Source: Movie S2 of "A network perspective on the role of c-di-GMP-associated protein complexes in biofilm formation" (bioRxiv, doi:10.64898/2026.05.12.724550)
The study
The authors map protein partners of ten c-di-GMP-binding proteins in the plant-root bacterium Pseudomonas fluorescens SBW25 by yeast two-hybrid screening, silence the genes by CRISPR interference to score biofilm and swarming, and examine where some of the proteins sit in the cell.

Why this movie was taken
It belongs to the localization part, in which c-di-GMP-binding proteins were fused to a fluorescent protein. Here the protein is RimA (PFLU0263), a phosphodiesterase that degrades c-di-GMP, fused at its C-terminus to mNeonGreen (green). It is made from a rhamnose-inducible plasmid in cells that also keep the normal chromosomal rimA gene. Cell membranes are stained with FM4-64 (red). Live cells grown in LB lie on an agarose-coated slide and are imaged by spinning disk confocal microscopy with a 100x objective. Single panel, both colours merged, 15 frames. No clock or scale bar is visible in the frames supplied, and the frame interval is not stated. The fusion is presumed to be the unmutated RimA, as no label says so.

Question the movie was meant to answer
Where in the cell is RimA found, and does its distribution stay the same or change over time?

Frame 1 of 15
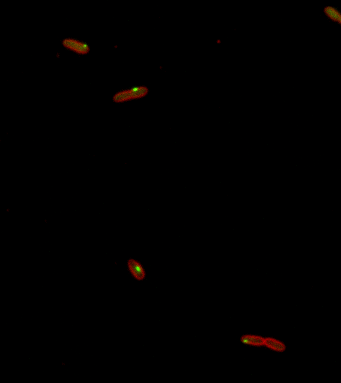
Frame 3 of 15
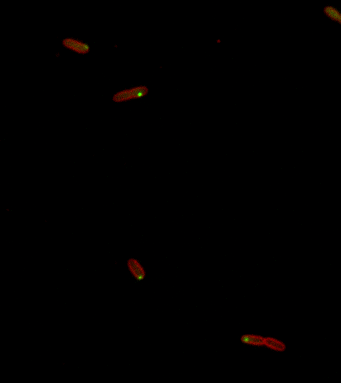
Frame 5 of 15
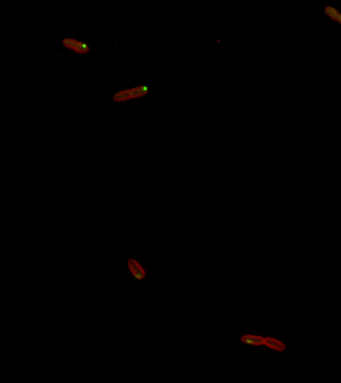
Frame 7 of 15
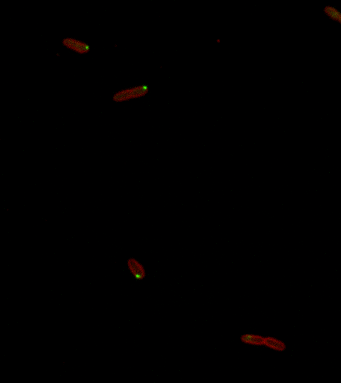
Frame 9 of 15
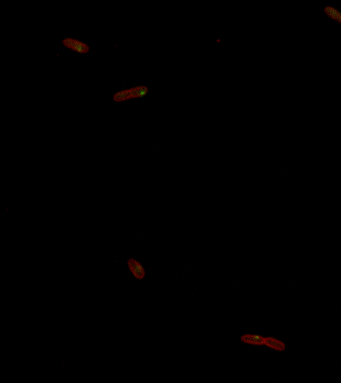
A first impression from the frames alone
RimA forms a mobile cluster, usually one per cell, rather than sitting at a fixed polar or mid-cell address. Frames: in four cells the clear focus appears at poles, side walls and the cell interior while the FM4-64 outline stays put; each cell shows at most one clear focus until the last two frames of the short cell. Established: large passive particles in bacteria diffuse through crowded cytoplasm, and diffusion of c-di-GMP limits how local a roaming phosphodiesterase could keep the messenger. Inference: a roaming RimA body would degrade c-di-GMP on the move, or be a storage or inactive state. Having one body instead of many suggests coalescence or rare nucleation, which both a condensate and a plasmid-driven aggregate would give.

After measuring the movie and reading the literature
Roaming single RimA spot, already reported by authors
In four of the five cell outlines in view, one bright spot of the enzyme RimA moves about inside the cell; this is real but already reported by the authors, and only one of the four spots shows the pole-to-pole crossing they describe.

What could not be tested comes first: this single-plane movie of 15 frames has no clock, no DNA stain, no mNeonGreen-only control and no c-di-GMP readout, and the only other movie shows another protein. It can show that a RimA body moves, but not what it is or what it does.

RimA is a small phosphodiesterase that degrades c-di-GMP. The first reader saw one mobile body per cell with no fixed address. This is confirmed in 4 of 5 outlines. The cells stay within 1 px while the focus moves 2.85 px per frame on average and up to 8 px. Two points need softening. Only 1 of 4 foci crosses from pole to pole, and the long cell's focus keeps to one end from frame 4. One focus per cell holds with one exception: in frame 14 of the short cell a second peak reaches about 0.8 of the first, 3.2 px away, which could be splitting or motion during exposure. The focus also fades and returns, so it probably leaves the plane.

How it moves is split. In 3 of 4 cells the displacement grows as confined diffusion predicts (exponents 0.70-0.86). The top-left cell has 1.72, outside the confined Brownian null (0.3-0.8% for any of four) and like a directed control. Run-length tests were not significant, but they are less sensitive, so I no longer hold that passive wandering explains every cell. Polar holding by the nucleoid followed by one crossing is an untested alternative to scanning.

The paper already reports the finding: a single focus moving between poles in about 20 s, 27 foci at 0.26 um/s, and a diffuse E47A mutant. It proposes DisA-like scanning; DisA's moving focus is established. The Fig. 9A strip resembles the top-left cell, the only one here that crosses (inference).

The first reader's catalytically dead test is therefore done, and it weakens a purely tag-driven aggregate. It does not settle it: E47A expression was not found and the purified variant is intractable. E. coli aggregates are also usually single and diffusive, slow plasmid induction favours one polar body, and mNeonGreen aggregates in worm neurons. The roaming-sink and storage ideas remain untested.

The finding is real and already in the source. What remains is a caution from four tracks: mean speed does not show scanning, and the MSD of the authors' 27 tracks would help decide.

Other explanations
(1) DisA-like scanning (authors), about 35%. For: top-left exponent 1.72, beyond the passive null. Against: 3 of 4 tracks show no persistence; mean speed of 0.26 um/s for n = 27 does not separate directed from random motion; no DNA stain. (2) Tag- or plasmid-driven aggregate as the nature of the body, about 30%, compatible with either motion type. For: inducible plasmid; no mNeonGreen-only or native-locus control found; unstressed E. coli has at most one aggregate per cell, moving by diffusion (PMC3636022); GFP fusions induced slowly become unipolar (PMC4123723); mNeonGreen aggregates when overexpressed in worm neurons (PMC10884832). Against: same-tag E47A is diffuse, though its expression level was not found and the purified variant is intractable (PMC7343187). Apparent D from the paper's speed is about 0.029 um2/s against 'of the order of 500 nm2/s' for IbpA aggregates; the latter is one sentence I could not cross-check, and mine assumes a 1.33 s interval and ignores localization error, so this is weak. (3) Several clusters with one in the slice, about 10%; the short cell's frame 14 double peak is compatible; needs z-stacks. (4) Stage drift: rejected.

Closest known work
Nearest: the source preprint (opened): same protein, movie and conclusion; left over is only that 3 of 4 tracks show no persistence and the illustrated cell appears to be the one that does. PMC6547438 (opened): B. subtilis DisA-GFP, a cyclic-dinucleotide synthase in one fast-moving focus that pauses at DNA damage; different organism, nucleotide and enzyme direction, binds DNA. PMC3636022 (opened): E. coli IbpA-YFP aggregates, usually one per cell, Brownian; not a signalling enzyme. PMC4123723 (opened): plasmid GFP fusions become unipolar at slow induction. PMC10884832 (opened): mNeonGreen aggregates in worm neurons. PMC7343187 (opened): RimA biochemistry and E47A; no localization in the passages searched. PMC4741518 (opened): no match for localization terms. PMC10212136 (abstract only): review of polar c-di-GMP enzymes.

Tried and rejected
Drift and repeated frames: rejected. 'Passive motion explains all four cells': rejected in its simple form, since the top-left exponent lies beyond the null. 'No second peak in any frame': withdrawn; short cell frame 14 has one. Splitting versus motion blur in frames 14-15: cannot tell. Restricting MSD to sharp frames leaves the three exponents at 0.51-0.86 and the top-left at 2.70, but on 2-5 pairs per lag, too few to trust. Movie S1 as control: unusable. Absolute speeds: no scale or interval in the file; about 1.33 s is inferred from Fig. 9A.

